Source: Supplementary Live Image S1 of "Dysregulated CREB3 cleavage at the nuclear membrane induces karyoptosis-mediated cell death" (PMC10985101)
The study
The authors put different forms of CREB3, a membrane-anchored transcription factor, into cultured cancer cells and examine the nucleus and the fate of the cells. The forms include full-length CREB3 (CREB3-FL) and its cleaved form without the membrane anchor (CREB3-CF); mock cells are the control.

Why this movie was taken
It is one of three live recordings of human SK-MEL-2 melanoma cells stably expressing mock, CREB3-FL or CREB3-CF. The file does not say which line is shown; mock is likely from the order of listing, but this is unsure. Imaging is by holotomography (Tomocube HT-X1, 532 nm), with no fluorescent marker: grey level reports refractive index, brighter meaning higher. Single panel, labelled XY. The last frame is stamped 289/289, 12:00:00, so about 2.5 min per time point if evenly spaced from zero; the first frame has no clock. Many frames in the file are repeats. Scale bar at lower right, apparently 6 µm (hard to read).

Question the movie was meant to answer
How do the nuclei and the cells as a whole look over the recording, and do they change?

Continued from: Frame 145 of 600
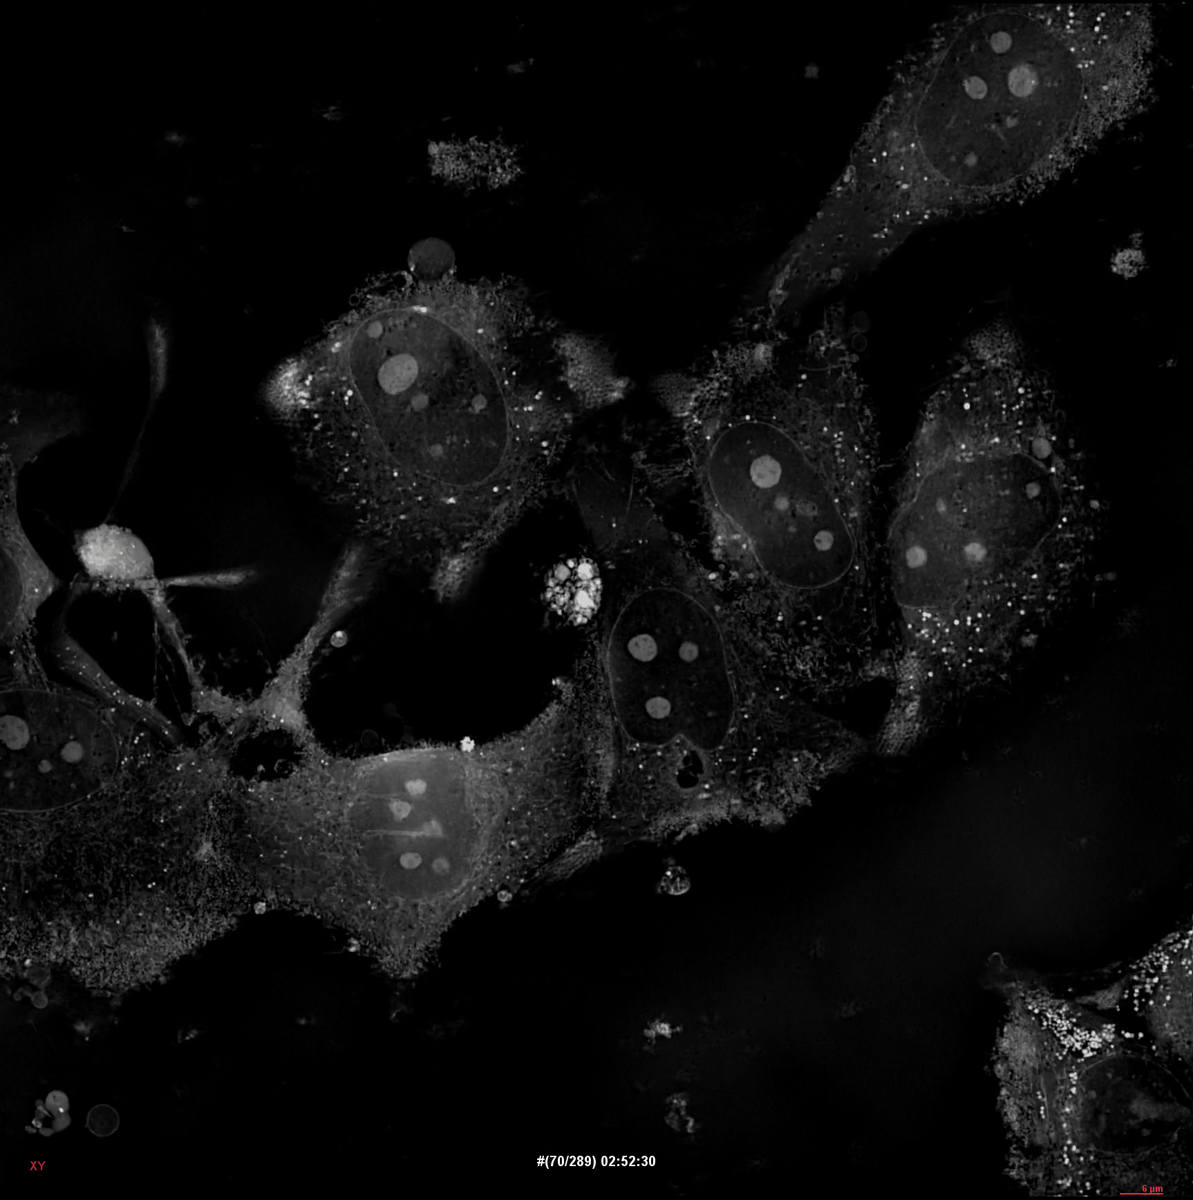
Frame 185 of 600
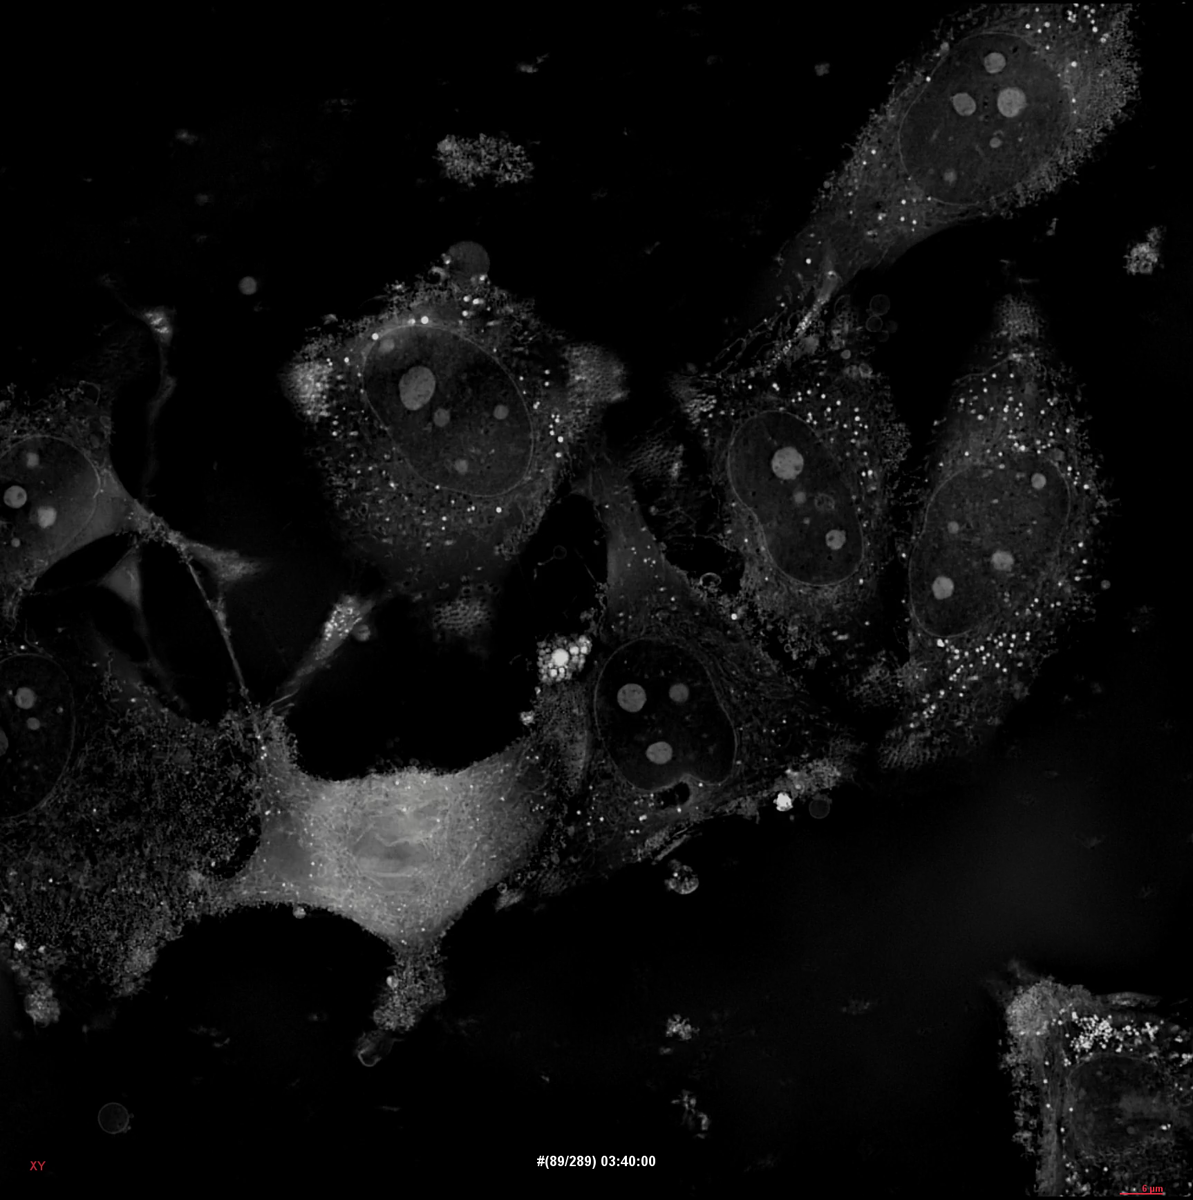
The large cell reclaims the cytoplasm in its process, then contracts into a denser, tent-like body. The dense ball lengthens into a spindle, reaches the node by 03:07 and merges with the body by 03:15, leaving a thin strand. This confirms a cytoplasmic swelling and supports the draining I doubted earlier. The cell then separates from its left neighbour, and its margins bow inward between attached corners as a process lengthens from the lower corner, consistent with rising actomyosin tension. The branch toward the compact cell thins at its root while its tip becomes granular.

Its nucleus turns, and the single streak becomes several forked and wavy lines, so envelope folding now looks likelier than a reconstruction seam. A nucleolus inside a nuclear outline still shows at 03:37; by 03:40 fold lines cross the nucleus and overlie it. The nucleus is therefore wrinkled rather than lost, probably by contraction. Mitotic entry is possible, but I see no distinct chromosomes and no sign that the envelope has broken down.

Elsewhere, nuclei stay well outlined with distinct nucleoli, and the vacuoles beside the notched nucleus shrink in section.

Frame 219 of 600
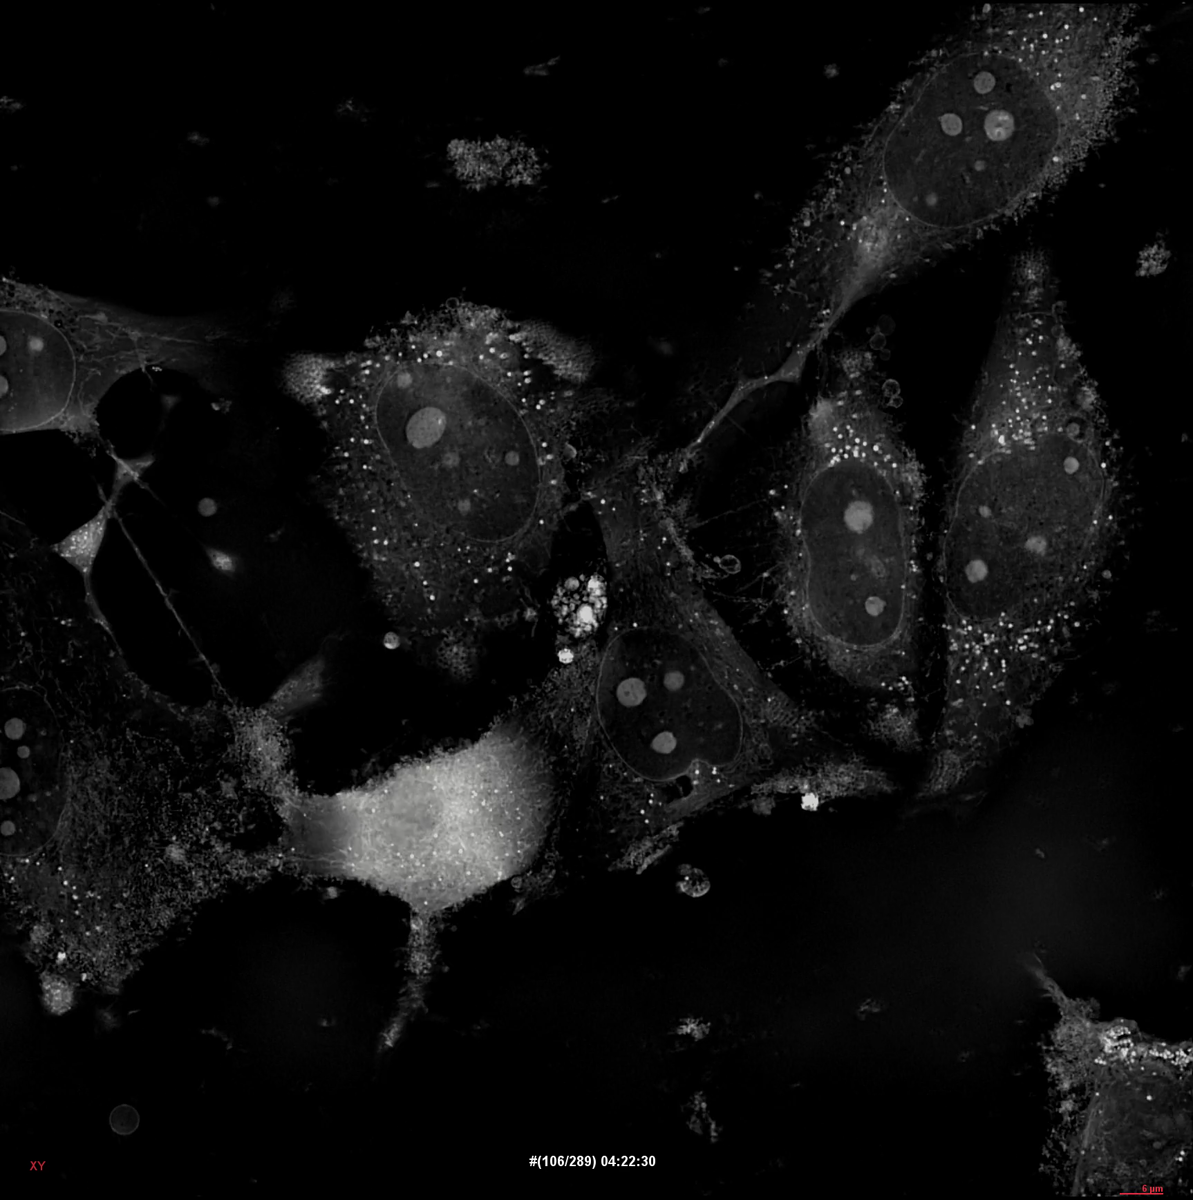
The large cell keeps rounding up into a dense, dome-like body, probably because cortical actomyosin contracts while adhesions let go, and its nucleus loses its interphase structure. At 03:42 a nucleolus still lies inside an outlined nucleus. Fold lines then cross it in new directions at 03:47 and 03:52, the outline is last seen faintly near 03:57, and no nucleolus is recognisable afterwards. At 04:17 a rounded, paler zone holds coarse strands, possibly condensing chromatin. Folding, then loss of nucleolus and outline during rounding, would suit prophase. The section may also only graze the nucleus, and I see no separate chromosomes and no blebbing, so neither division nor death is proven.

Its strand toward the upper-left cell carries small swellings early, then becomes straight and very thin, as a taut retraction fibre would. That neighbour withdraws and spreads a filament-rich lamella.

On the right, the cell beside the rightmost one retracts into a spindle, leaving fine fibres. Its nucleus swings by about 20° toward the cell's new long axis, narrowing little and keeping its outline, so it probably turns with the cell more than it is squeezed. The cell above draws its tail into a thin process. The vacuoles persist in the now sharper nuclear notch, supporting indentation.

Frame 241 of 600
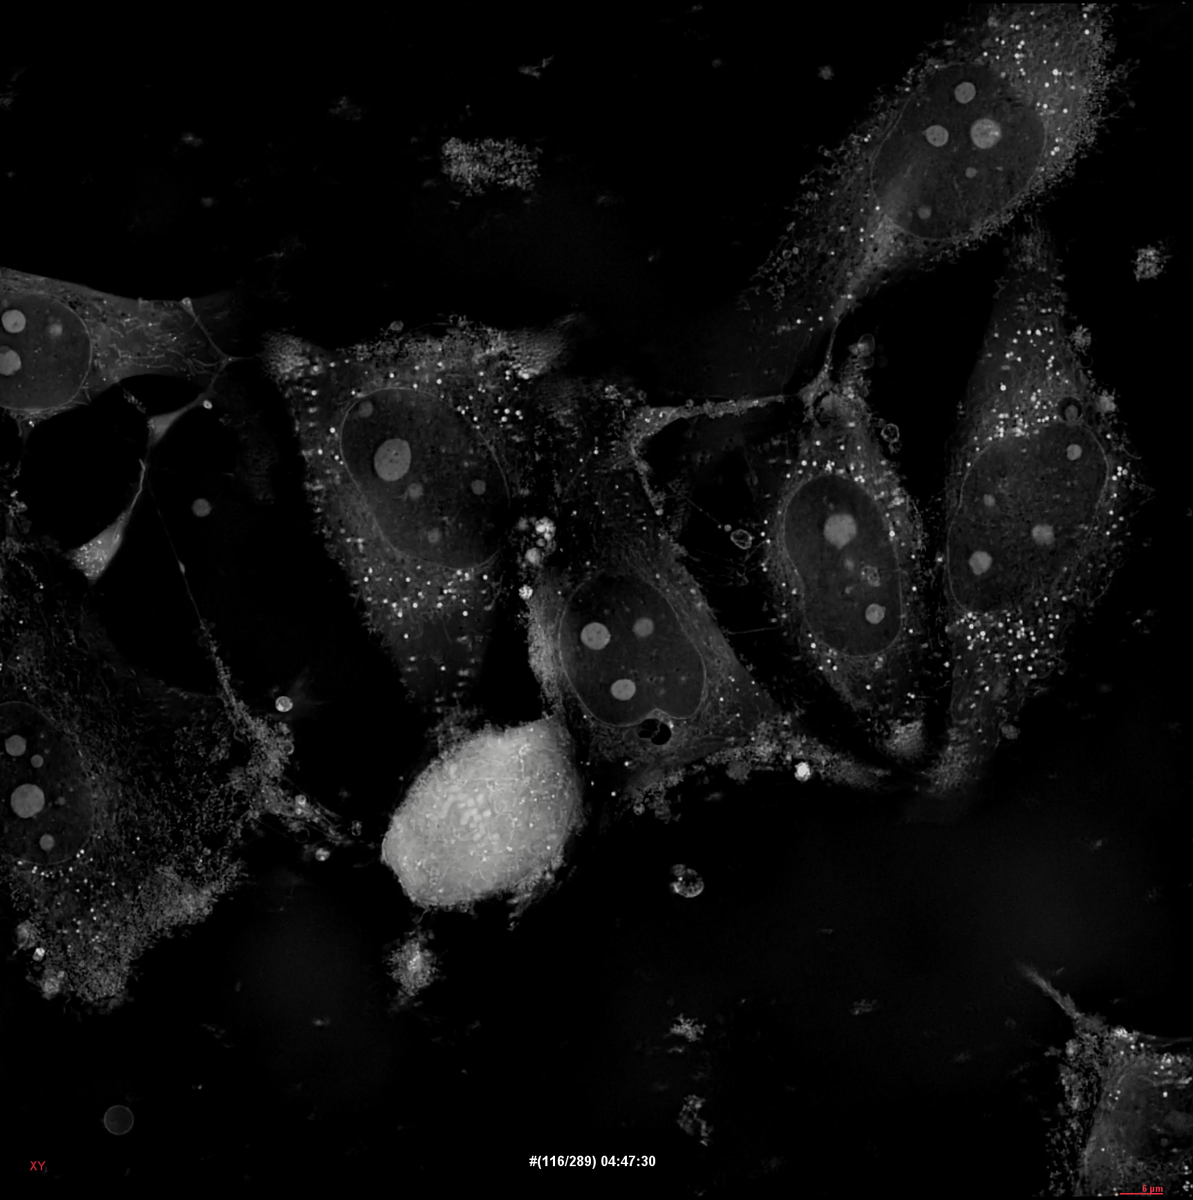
The large cell now looks to be in mitosis, passing from prometaphase toward metaphase. It releases its lateral attachment by about 04:40 and closes from a tent into a dense egg shape, as expected when adhesions disassemble and cortical actomyosin tension with osmotic pressure rounds a cell (PMC7423972). Short, rod-like dense bodies with no envelope around them are visible by 04:32, before the cell is fully round, and between 04:42 and 04:47 they gather in a loose band roughly at right angles to its long axis. These are most likely condensed chromosomes approaching a metaphase plate, so the earlier lost nuclear outline now looks like prophase and envelope breakdown rather than a focus effect alone. Smooth contours without blebs or fragmentation argue against apoptosis.

Its lower tail breaks away, leaving an isolated granular patch. The strand toward the upper-left cell stays with the left neighbour's margin, so my assigning it to the rounding cell is now doubtful.

The spindle cell's nucleus tilts back and widens slightly, consistent with reversible deformation. The compact cell extends a tapered end toward the vacated space; interphase nuclei stay intact.

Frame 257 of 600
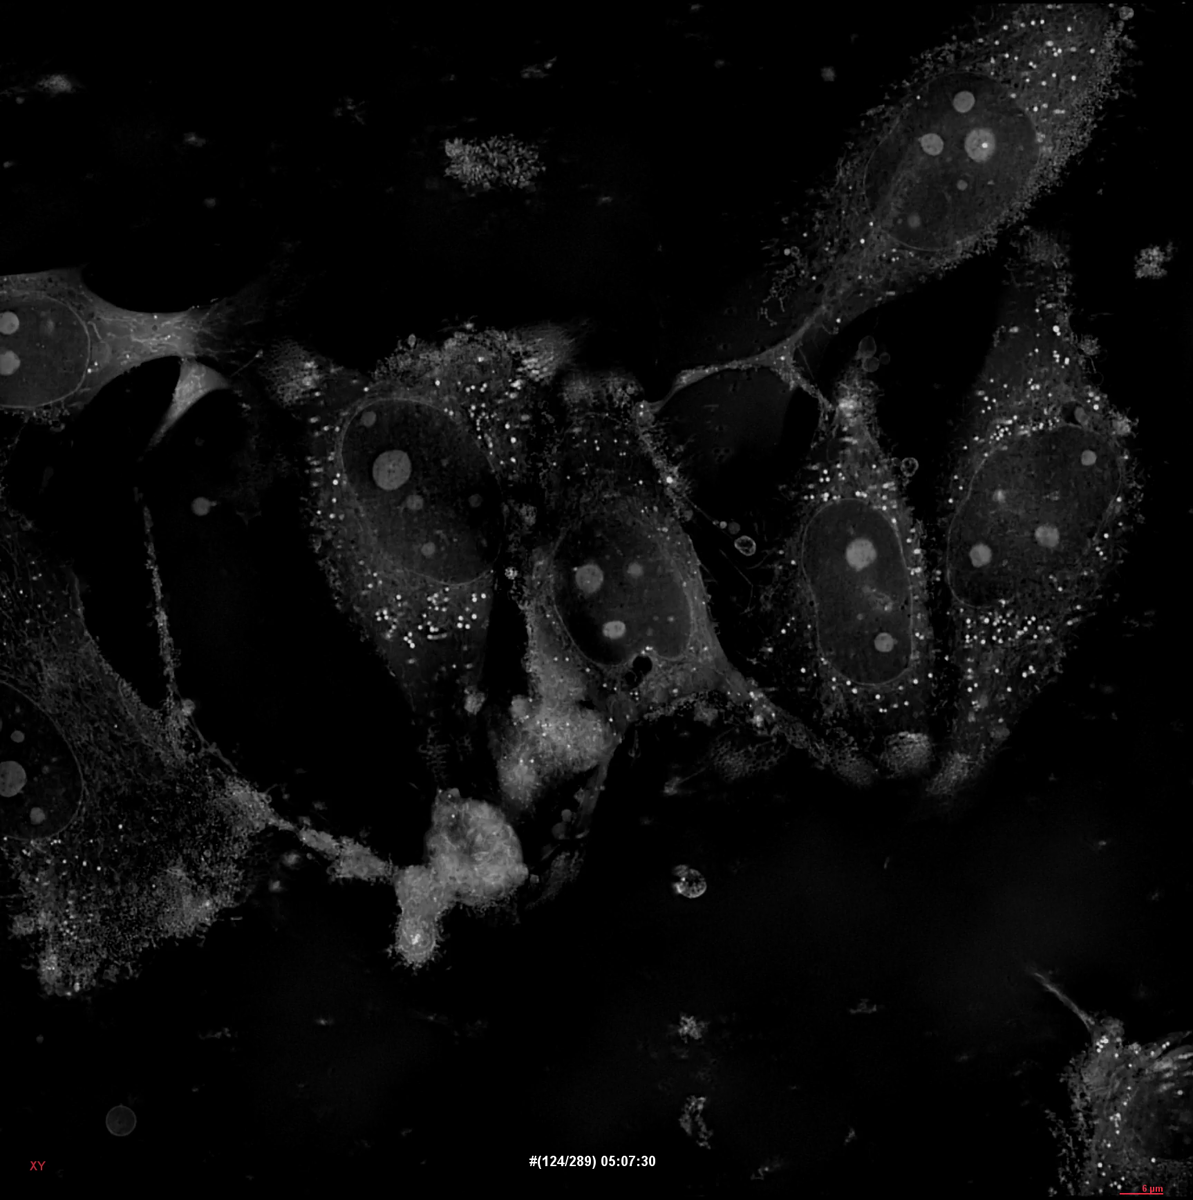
The rounded cell now very probably divides. Until 05:02 it stays dense and egg-shaped, with its rod-like chromosomes in a loose band across its long axis, as in metaphase viewed imperfectly. At 05:05 the band is gone and the cell lengthens along that axis, from about 1.5 to 2 times as long as wide, with a bulge at one pole: the elongation expected in anaphase. By 05:07 two lumpy masses lie apart along the same axis, as furrowing would leave them, and their lobed surfaces resemble the polar blebs of other dividing cells. Separated chromosome sets and a midbody are not resolved, and the masses are smaller and less dense than the parent, so much of each daughter probably lies outside the optical section.

The left neighbour's branch extends to contact the lower mass. Its upper strand loses its visible link to the upper-left cell and persists, supporting its ownership by the left neighbour, while the upper-left cell reels in its own swollen tail, probably by contraction. Interphase nuclei remain enclosed; the vacuole-indented notch persists.

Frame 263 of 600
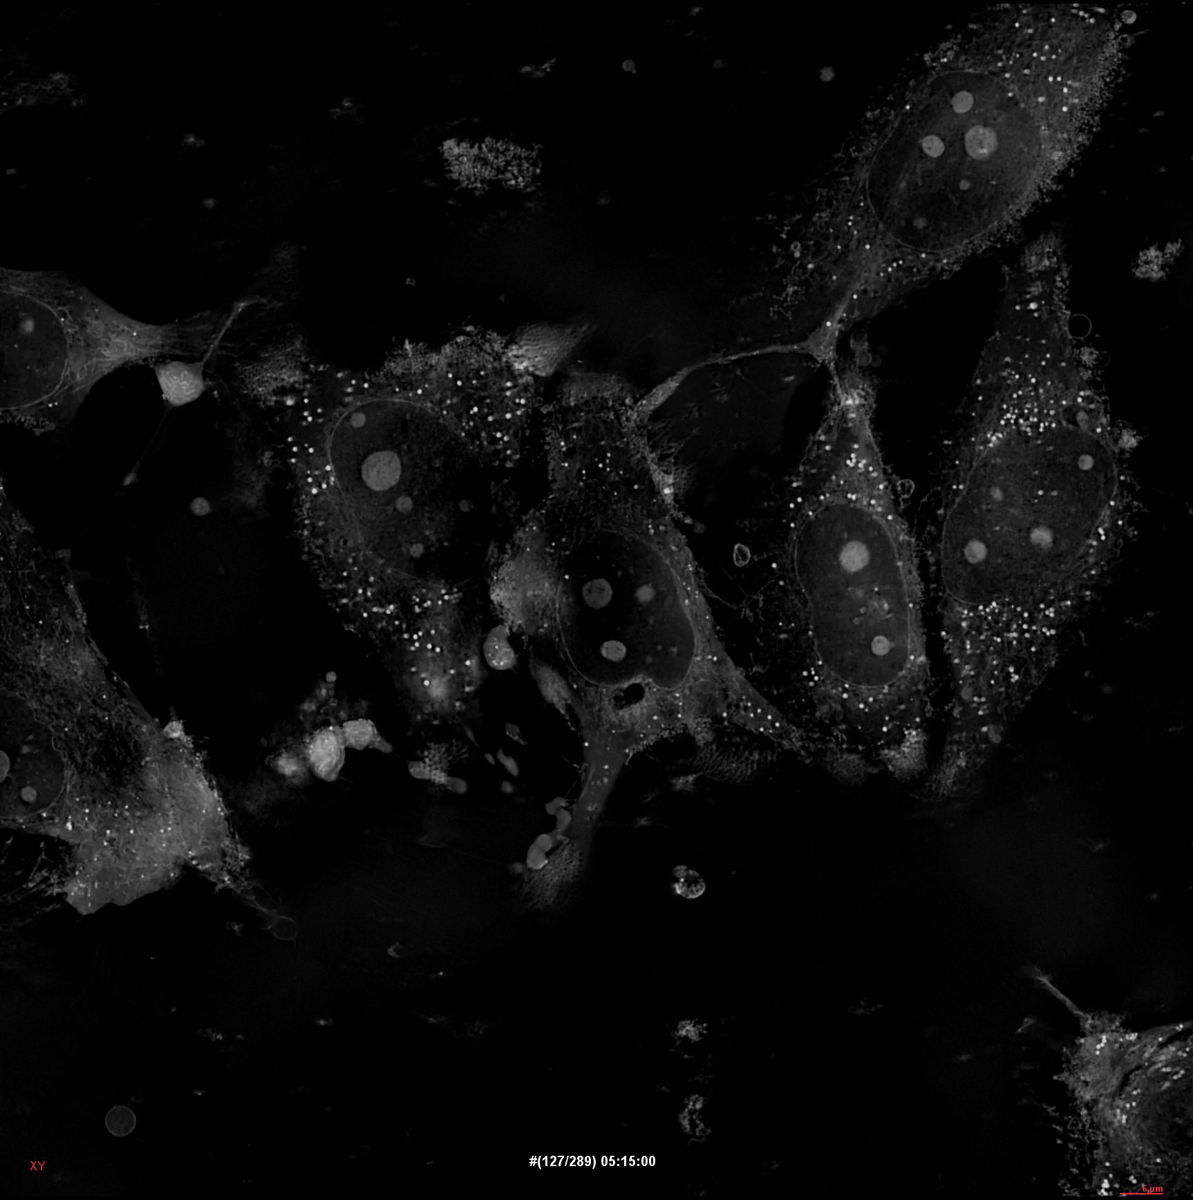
Both daughters bleb hard and seem to lift partly out of the section, so they no longer show as two coherent masses. By 05:10 the mass beside the notched cell resolves into three dense, smooth-edged lobes, of which about one obvious ball remains by 05:12. The other mass rounds up, then elongates, and by 05:15 is a smaller lobed cluster about a nuclear length away, with small bodies scattered between. Coming straight after a chromosome band and anaphase-like elongation, this fits vigorous blebbing during cytokinesis, with most of the volume outside the section, better than apoptotic fragmentation. Daughter nuclei and a midbody are not yet seen.

The left neighbour loses contact with the lower mass by 05:10. Its branch beads and is pulled into its margin within about five minutes, leaving a dense wedge of cytoplasm and a fine tail, as elastic and actomyosin recoil would produce. Its upper strand also disappears from the section. The upper-left cell's tail swelling rounds into a ball on thin fibres, probably after losing an attachment. The interphase nuclei still look enclosed, and the vacuole stays in the notch.

